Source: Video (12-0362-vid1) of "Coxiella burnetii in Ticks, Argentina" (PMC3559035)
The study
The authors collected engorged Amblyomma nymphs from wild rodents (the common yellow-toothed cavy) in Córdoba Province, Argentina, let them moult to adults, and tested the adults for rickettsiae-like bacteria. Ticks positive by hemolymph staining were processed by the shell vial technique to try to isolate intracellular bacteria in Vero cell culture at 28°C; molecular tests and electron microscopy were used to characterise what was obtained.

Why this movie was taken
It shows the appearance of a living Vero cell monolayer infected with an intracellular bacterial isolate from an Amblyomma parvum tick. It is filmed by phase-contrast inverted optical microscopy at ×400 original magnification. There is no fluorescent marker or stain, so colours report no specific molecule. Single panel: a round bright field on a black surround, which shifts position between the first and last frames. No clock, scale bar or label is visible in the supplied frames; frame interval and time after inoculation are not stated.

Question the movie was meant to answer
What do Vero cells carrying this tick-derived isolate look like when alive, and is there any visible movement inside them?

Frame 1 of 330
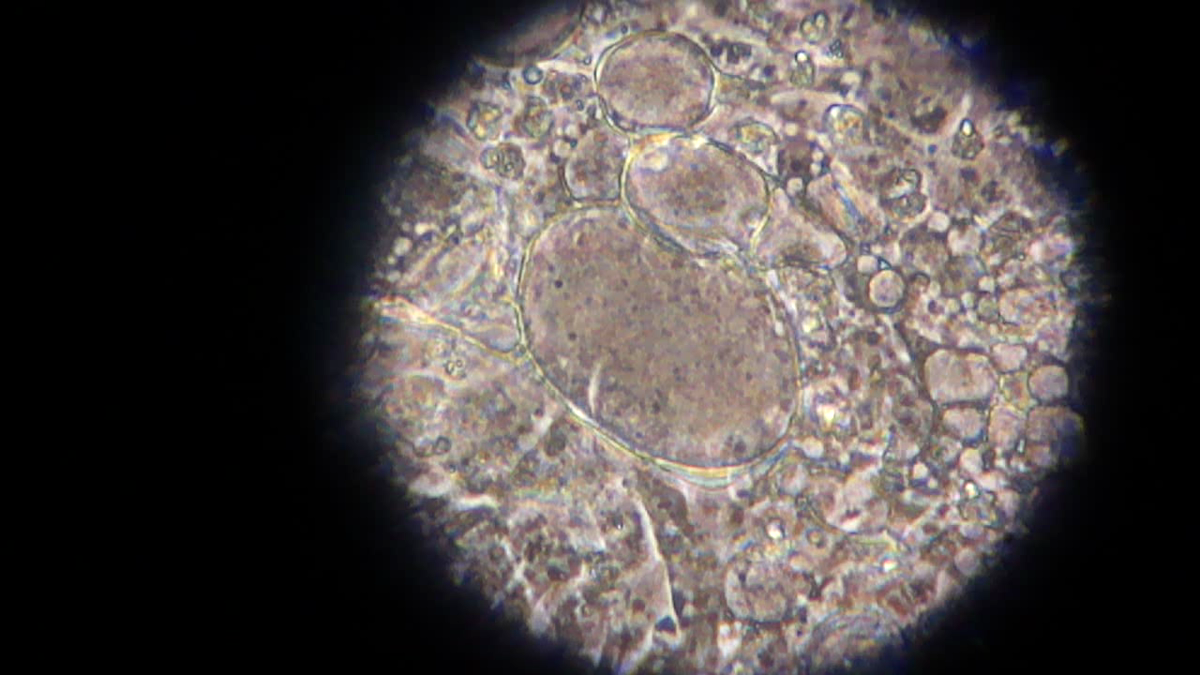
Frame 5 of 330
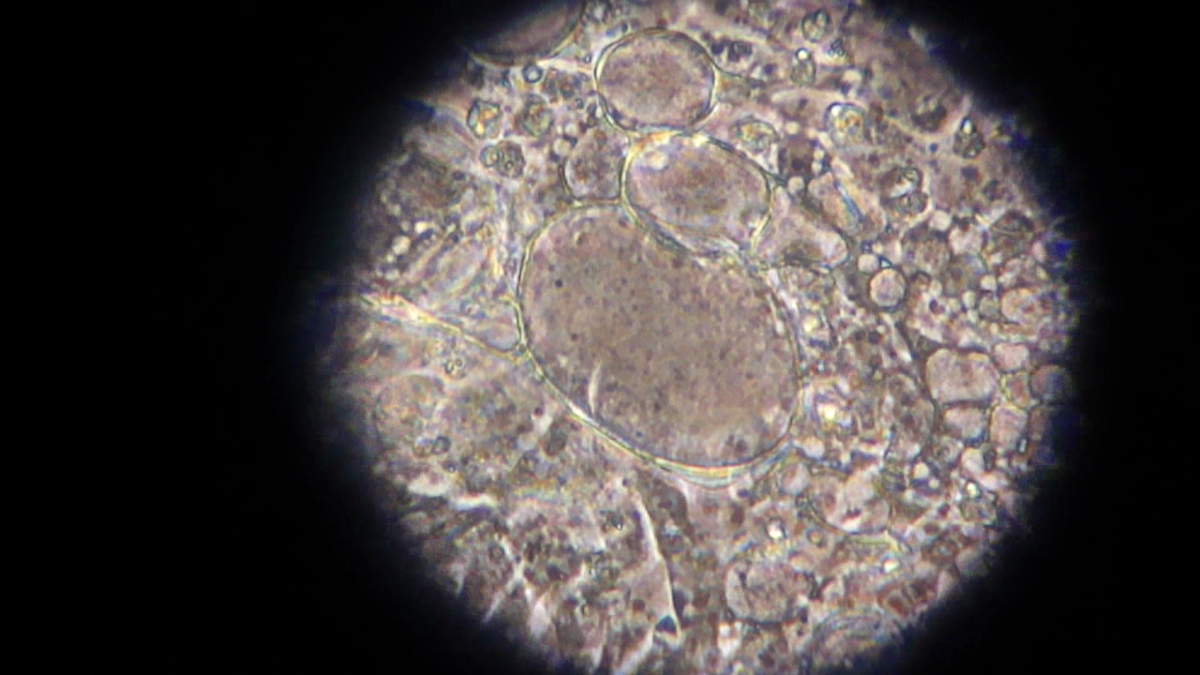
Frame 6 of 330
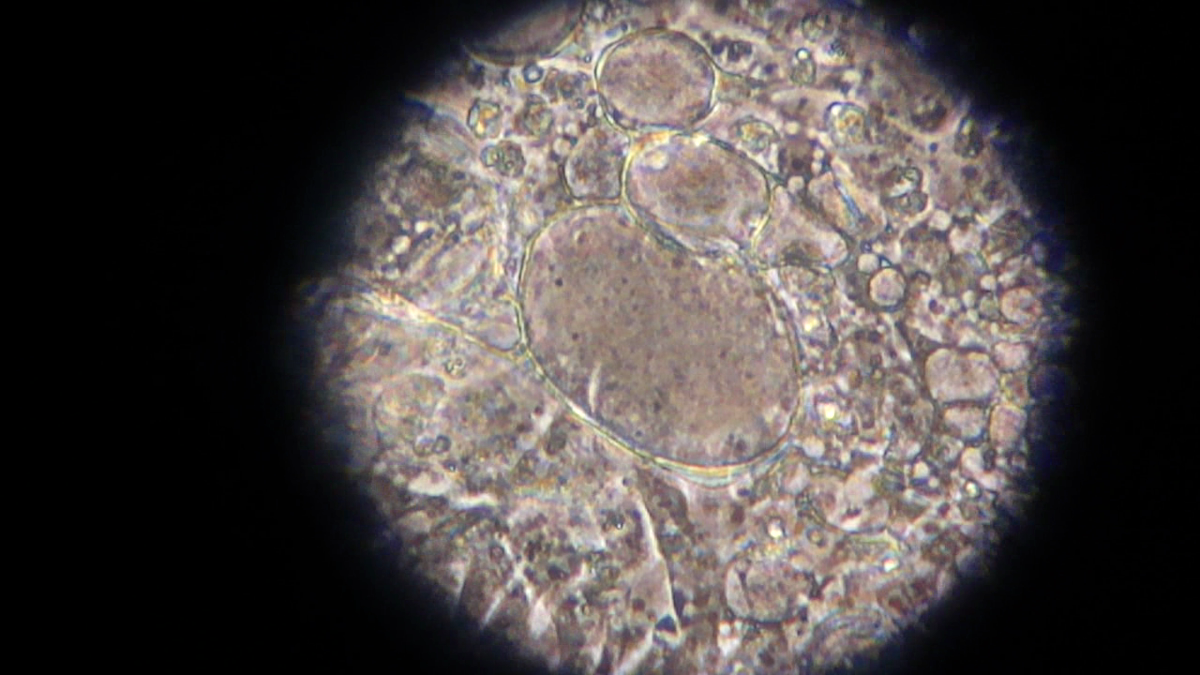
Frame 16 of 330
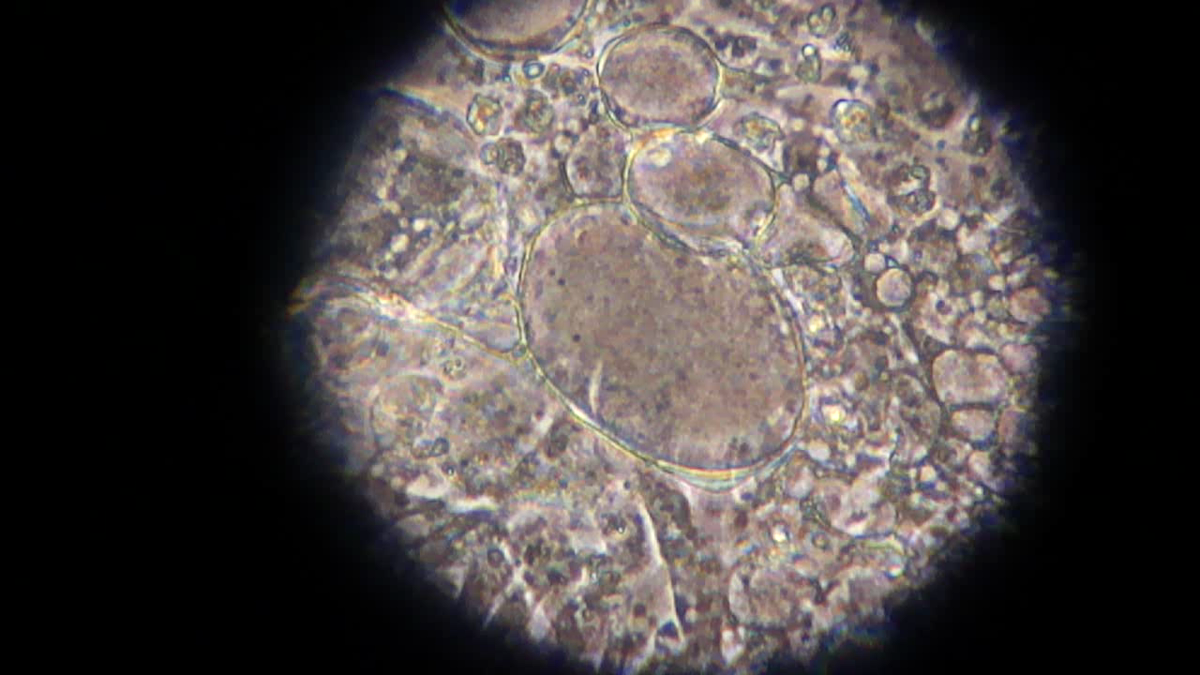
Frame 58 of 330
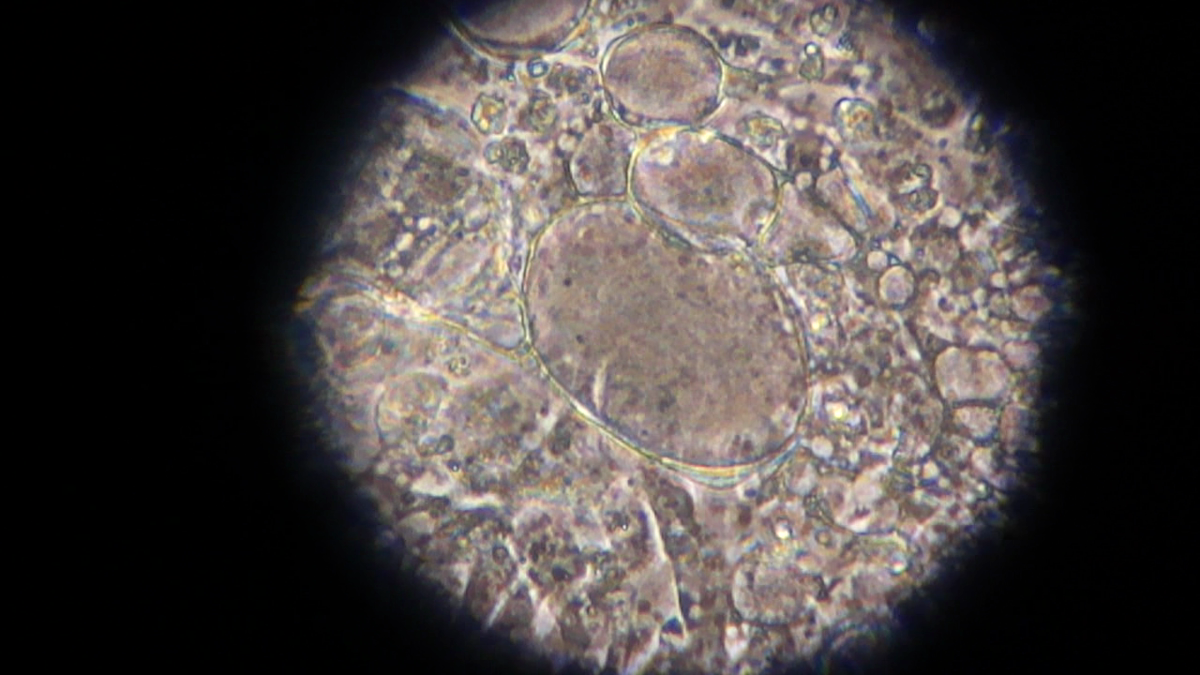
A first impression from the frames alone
Specks diffuse, but seem to roam less than bacteria-sized particles should in water. Seen and reported in the notes: the two specks move independently and reverse, and their mean squared displacement rises almost linearly with time. Yet each stays in a patch only about one and a half to two speck-widths across for the whole clip. Established physics: a free particle about 1 µm wide in watery fluid at 28°C should wander several of its own widths in about 11 s, and a smaller one relatively further. Inference: if the clip runs at ordinary video rate, the lumen may be several-fold more viscous than water (crowded, rich in polymer or lysosomal material), or the specks are large clumps, slowed by a nearby membrane, or weakly held. The nearly linear rise argues against a tight tether. This qualifies the earlier reading of simple watery fluid and bears on what fills such a vacuole. The unknown frame rate and scale are the main weakness.

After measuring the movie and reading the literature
Slow specks are probably just bigger particles
Dark specks inside one giant bacteria-filled vacuole wander as freely diffusing particles would, and the finer grain around them moves two to four times faster, so the specks are probably larger objects; an unusually thick vacuole fluid is neither shown nor ruled out.

What could not be tested comes first. There is one movie, no scale bar, no bead and no marker of what the specks are. Absolute viscosity and the cause of the slowness are therefore inferred.

In Vero cells carrying a tick-derived Coxiella burnetii isolate, two dark specks near the left wall of a giant vacuole stay in a small patch throughout the clip. The first reader asked whether they roam too little for bacteria-sized particles in watery fluid.

The observation holds in 2 of 2 specks. About 7 px wide, they cover 11-14 px per axis in 330 frames. Their steps are independent, a static dot barely moves, and all but 1 of 20 synthetic tracks were kept. Random walks with their measured diffusion coefficients, 0.11 and 0.18 px2/frame, fill similar patches; B's is lowish but not significantly. Confinement is not needed. A third speck behaves similarly.

The useful comparison needs no scale. The fine grain around them relaxes as a diffusing suspension, with D about 0.4-0.5 px2/frame in 2 of 2 vacuoles and 0.36-0.37 beside the specks once these are subtracted. The same analysis on tiles holding the specks returns 0.07 and 0.14, so the contrast is not a difference between methods. In one fluid the specks would be 2-4.5 times larger than the grain: clumps, large forms or debris, one of the options the first reader listed.

Three results weaken this. Optically the grain is only about 0.8 times as wide as the specks, perhaps because of blur. Small specks that could be linked were no faster than A and B, in a test biased towards slow ones. Static regions also give an apparent D near 0.2, though registration jitter has far less amplitude than the lumen signal.

Viscosity stays open. The thumbnail supports about 30 frames/s. Nuclei in panel B, which shows this same vacuole, suggest 0.21-0.29 um/px; organisms of the published size would then imply 1.2-2.3 times water. At 0.14 um/px the answer is about five times water; at 0.5 um/px it is impossibly below water. Wall drag may contribute.

The source paper, text and all five panels, reports a 'seething mass' without measuring it. I found no paper measuring diffusion in this vacuole, within open titles and abstracts. Verdict: probably ordinary Brownian motion of larger particles. Beads of known size, filmed at a calibrated scale, would settle it.

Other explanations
1) Lumen several-fold thicker than water: about 25%. For: at 0.14 um/px (vacuole about 40 um) 0.4 um grain implies 5 times water and 1 um specks 7 times; the largest vacuole in PMC13248727 is only 2,073 um3 (about 16 um sphere), so a small scale is not absurd. Against: that scale makes nuclei about 10 um; 0.25-0.3 um/px gives near water for grain.
2) Drag from a nearby wall: about 13% as main cause, possible contributor. For: both specks stay at near-constant contrast, and grain beside them is somewhat slower (0.36-0.37) than at the centre (0.51). Against: grain there is still faster than the specks. Their height above the floor is unknown.
3) Weak tether or cage: about 4%. For: alpha 0.90 and 0.96, B's long-lag MSD lowish (p = 0.20). Against: all lie within the free-walk null.
4) Tracking, shake or compression artefact: about 3%. For: apparent D of 0.2 in static areas. Against: uncorrelated steps, static dot, injected blobs.
5) Active motility: not needed; step autocorrelation is 0.07-0.09 at lag 1.

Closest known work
PMC3559035 (opened; nearest): same movie and vacuole, reports seething only. What is left as new: the motion measurement, that specks diffuse freely and grain is 2-4.5 times faster. PMC13248727 (opened at matching passages): 3D EM of Coxiella vacuoles in HeLa cells, 2,059 cells in 2,073 um3 in the largest; crowding and size, no motion found in those passages. PMC5329641, PMC4528172, PMC10461009 (opened, searched for motion and viscosity words): no match. PMC4038436 (abstract only): Brownian-looking particles in banana cells. PMC12388072 (abstract only): review of particle-tracking viscosity methods. No paper found measuring diffusion inside a Coxiella vacuole; only open titles and abstracts were searched.

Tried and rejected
Duplicate frames: none seen; smallest inter-frame difference 1.98, no parity pattern. Shared shake: rejected (step correlations 0.04, 0.02). Tether: not needed. Grain rate due to jitter: rejected by amplitude (2.9 against about 60), although the jitter fit alone returns D 0.215. Grain rate due to defocus in z: simulated and too small to explain the gap (0.13 reads 0.18 with z blur). Larger scales, from eyepiece field (about 0.65 um/px, general knowledge) or control-cell density (about 0.5, rough by eye), contradict the nuclear scale; they give 0.24-0.41 times water for 0.4 um grain, impossible for passive spheres that size, so either the scale or the size is wrong. This conflict is unresolved. Single-particle linking of grain: too few long tracks.

